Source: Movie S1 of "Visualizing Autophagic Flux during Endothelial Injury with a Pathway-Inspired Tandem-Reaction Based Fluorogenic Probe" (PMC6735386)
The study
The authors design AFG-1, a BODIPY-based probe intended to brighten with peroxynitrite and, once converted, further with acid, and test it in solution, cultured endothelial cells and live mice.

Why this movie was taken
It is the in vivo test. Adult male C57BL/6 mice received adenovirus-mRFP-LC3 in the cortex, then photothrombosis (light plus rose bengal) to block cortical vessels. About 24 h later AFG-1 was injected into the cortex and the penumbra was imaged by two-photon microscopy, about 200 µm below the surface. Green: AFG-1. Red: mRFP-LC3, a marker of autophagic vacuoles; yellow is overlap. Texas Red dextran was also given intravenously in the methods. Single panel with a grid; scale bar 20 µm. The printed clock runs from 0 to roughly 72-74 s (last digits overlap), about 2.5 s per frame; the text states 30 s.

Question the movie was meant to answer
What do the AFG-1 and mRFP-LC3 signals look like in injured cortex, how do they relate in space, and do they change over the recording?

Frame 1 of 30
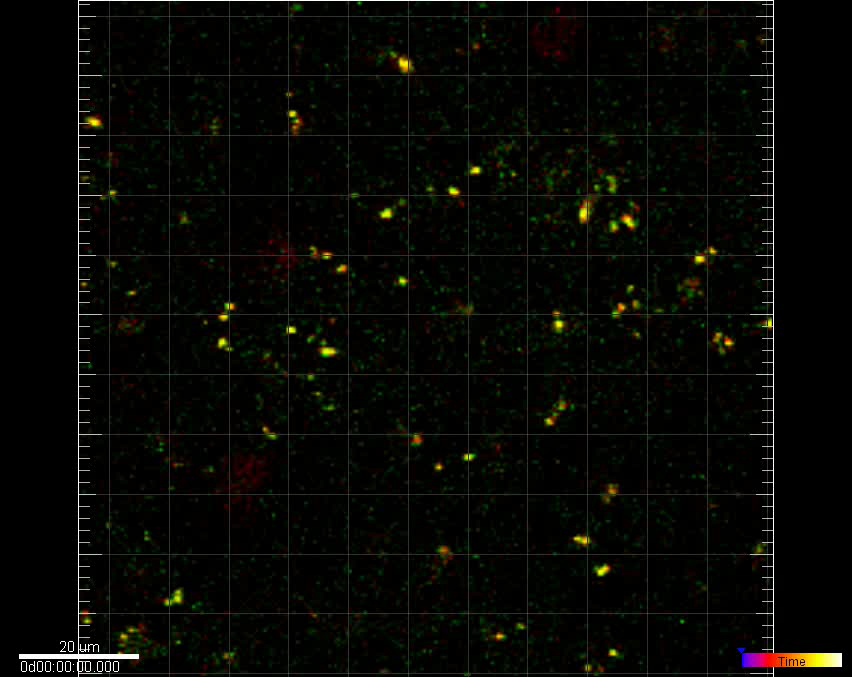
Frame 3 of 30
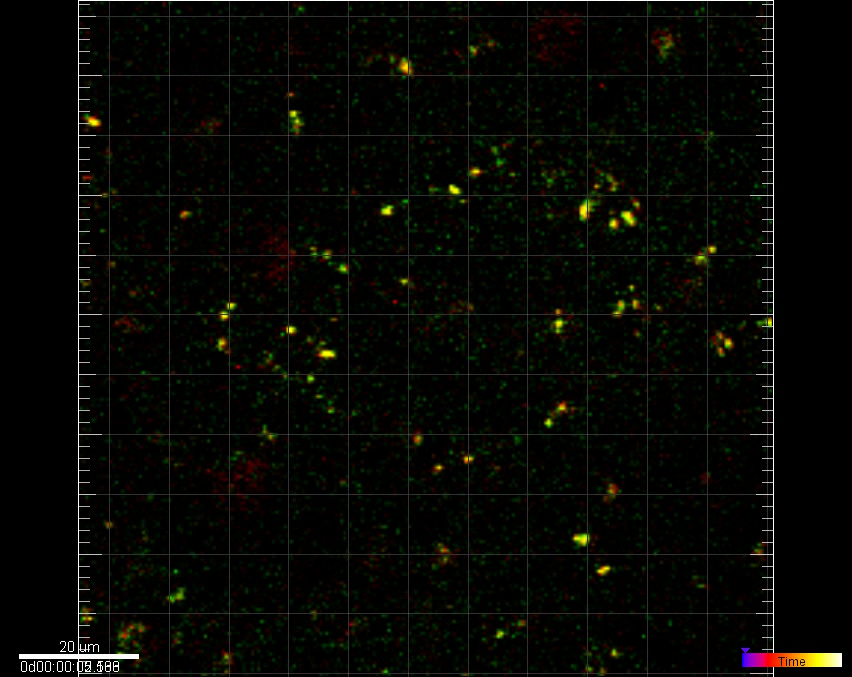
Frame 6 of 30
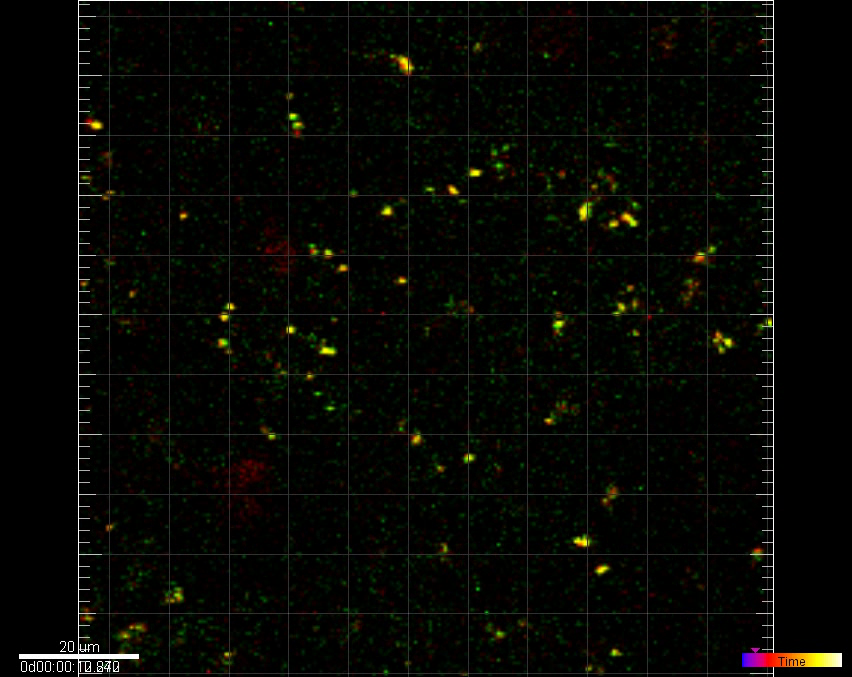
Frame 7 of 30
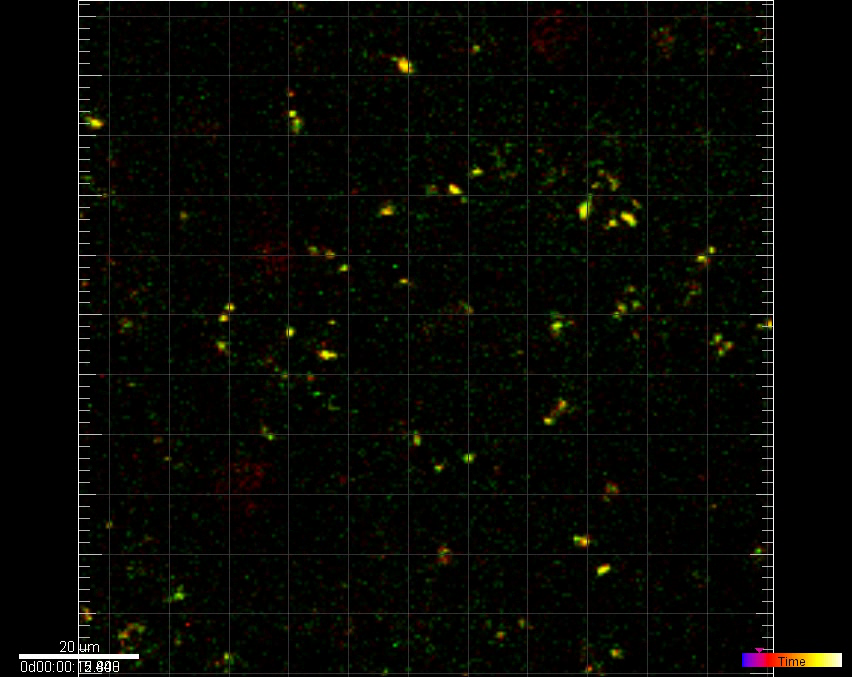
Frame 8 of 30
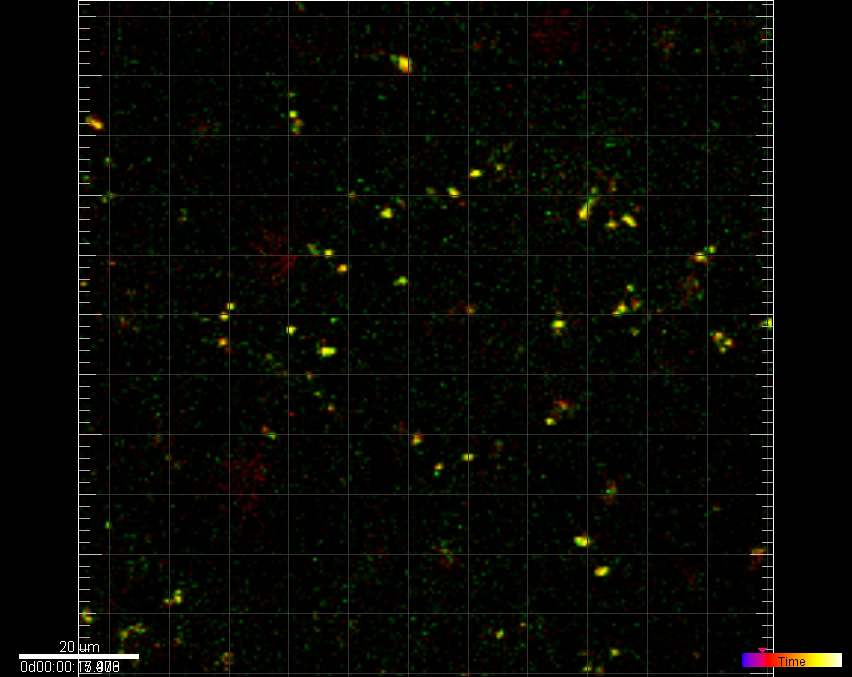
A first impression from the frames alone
Diffuse mRFP signal and bright puncta largely occupy different places. Frames: the three persistent 7–9 µm mRFP-channel patches contain no bright double-labelled puncta. Most bright puncta sit on dark background with no mRFP haze around them; a short row beside one patch is the main exception. Established: cells expressing fluorescent LC3 usually show a diffuse cytosolic, and often nuclear, pool alongside any puncta, and an adenovirus transduces only some cells. Inference: if the patches are transduced cells, much of the punctate signal may lie in cells that do not express mRFP-LC3, which would favour lipofuscin or bleed-through. Alternatively, LC3 may be almost fully lipidated in the punctate cells, or their haze may fall below the display threshold.

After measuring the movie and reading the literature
Red cell-sized discs rarely share places with dots
In this one mouse-brain movie three red discs the size of cell nuclei contain none of 59 bright yellow dots, and most dots sit on nearly dark background, but the movie cannot tell whether the dots are the red autophagy marker or some other glow.

The decisive experiments, injured cortex without virus or without probe, are not available, so what the dots are stays untested. What can be checked is where the two kinds of red signal lie.

A cell carrying fluorescent LC3 usually has a soluble pool, often brightest in the nucleus, plus dots on autophagic vacuoles. Here the diffuse red is confined to three discs 7-9.5 µm wide, 12-19 grey levels above their surroundings, with no green counterpart. None of 59 dots lies inside. That separation is real but weak: chance predicts 0.9 dots and gives none in half of trials. The discs are most likely nuclei; the paper's own cultured cell shows a red, AFG-1-free nucleus, and nuclear enrichment of soluble LC3 is published (PMC2843706). Vacuoles are cytoplasmic, so empty nuclei discriminate between no explanations. Vessels filled with dextran remain possible.

The surroundings of the dots matter more. Across 53 scorable dots red rises by 0.32 grey levels, green by 0.85; red exceeds green in 10 of 53 and no halo exceeds 3. If cytosol were about half as bright as the discs, 7-12 would be expected. Three results limit this. The discs themselves have rims of only 0.59, 1.11 and 3.1; 14 of 53 dots match the weakest; and 7 of 53 exceed the 95th percentile of random sites, where 2.7 are expected. Half the background pixels are clipped to zero. A transduced cell could therefore hide its cytosol in this display.

Colour does not settle it either. Most dots, 48 of 58, have nearly equal red and green and their centres coincide, but ratio differences repeat between odd and even frames (r = 0.88), four times the noise. That excludes one emitter with a fixed ratio and disfavours pure probe bleed-through, as does the probe's spectrum, nearly dark above 575 nm (Fig. S6). Two labels, or varied autofluorescence, both fit. Such autofluorescence is known in cortex of this age (PMC10067636), but the uninjured movie has 0 comparable dots against 82, so it would have to be injury-dependent. Fig. 5B also shows dots on the edge of a red disc.

Judgement: the observation is confirmed in one movie. Real mRFP-LC3 vacuoles are slightly favoured (about 45%) over mostly endogenous emission (about 40%); I cannot decide. The paper reports colocalisation and pictures diffuse red without comment. This is a caution about missing controls, not new biology.

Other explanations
1) Real mRFP-LC3 vacuoles whose soluble pool is lipidated, clipped, or whose nucleus is out of plane (about 45%). For: reproducible R/G spread as two labels would give, weak disc rims, 14 of 53 with rim-strength halo, 5 of 59 beside discs, Fig. 5B. Against: no halo above 3, mean halo below about 1 after clipping correction. 2) AFG-1 bleed-through as sole source of red (about 10%): disfavoured by R/G spread, by Fig. S6, where converted probe peaks near 505 nm and is almost gone above 575 nm (red band 575-645 nm), and by green bodies with little red in Fig. 5C. High red gain could still lift a tail. The remaining roughly 5% is unassigned. 3) For the discs, independent of 1-2: Texas Red dextran in vessel cross-sections (about 15%): red only, sharp edge, dextran given i.v.; against, irregular third disc, no elongated red capillaries. 4) Discs are dying cells holding rose bengal or other red dye (about 10%): absent in S2, but settings differ. 5) Image artefact (below 5%): fixed in tissue, red-only, far above background.

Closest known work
Nearest: PMC2843706 (opened): soluble EGFP-LC3 is about 1.8-fold enriched in nuclei, and diffuse falls relative to punctate signal on starvation in HeLa cells. Same: nucleus-like diffuse LC3 beside separate puncta. Differs: cultured cells, GFP, visible cytoplasm. PMC10067636 (opened): lysosomal autofluorescence in male C57BL/6 cortex by 3 months, in neurons, glia and endothelium, induced days after LPS and a problem for RFP work. Differs: fixed tissue, no stroke or probe; absent one day after LPS, which weakens a 24 h induction. PMC7295967 (opened by keyword): LC3 reporter puncta in cortical neurons, so real puncta are plausible. PMC12348049 (abstract only): lipofuscin by two-photon in human brain. Left as new: only the counts for this movie, i.e. 3 discs, 0 of 59 puncta inside, and the limited halo in 53. My searches found no re-examination of it.

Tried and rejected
Puncta avoid discs beyond chance: rejected (zero in 49% of shifts). Puncta enriched beside discs: not shown (p = 0.36). Uniform R/G as evidence of one emitter: rejected; the spread is reproducible. Bleed-through as sole source: disfavoured. Absolute absence of halo: rejected; 7 of 53 exceed the 95th control percentile. Disc texture as proof of nuclei: weak, split-half r 0.45-0.78 against 0.63 for background. First S2 counts inflated by ruler ticks; redone. Disc script failed once; rerun.

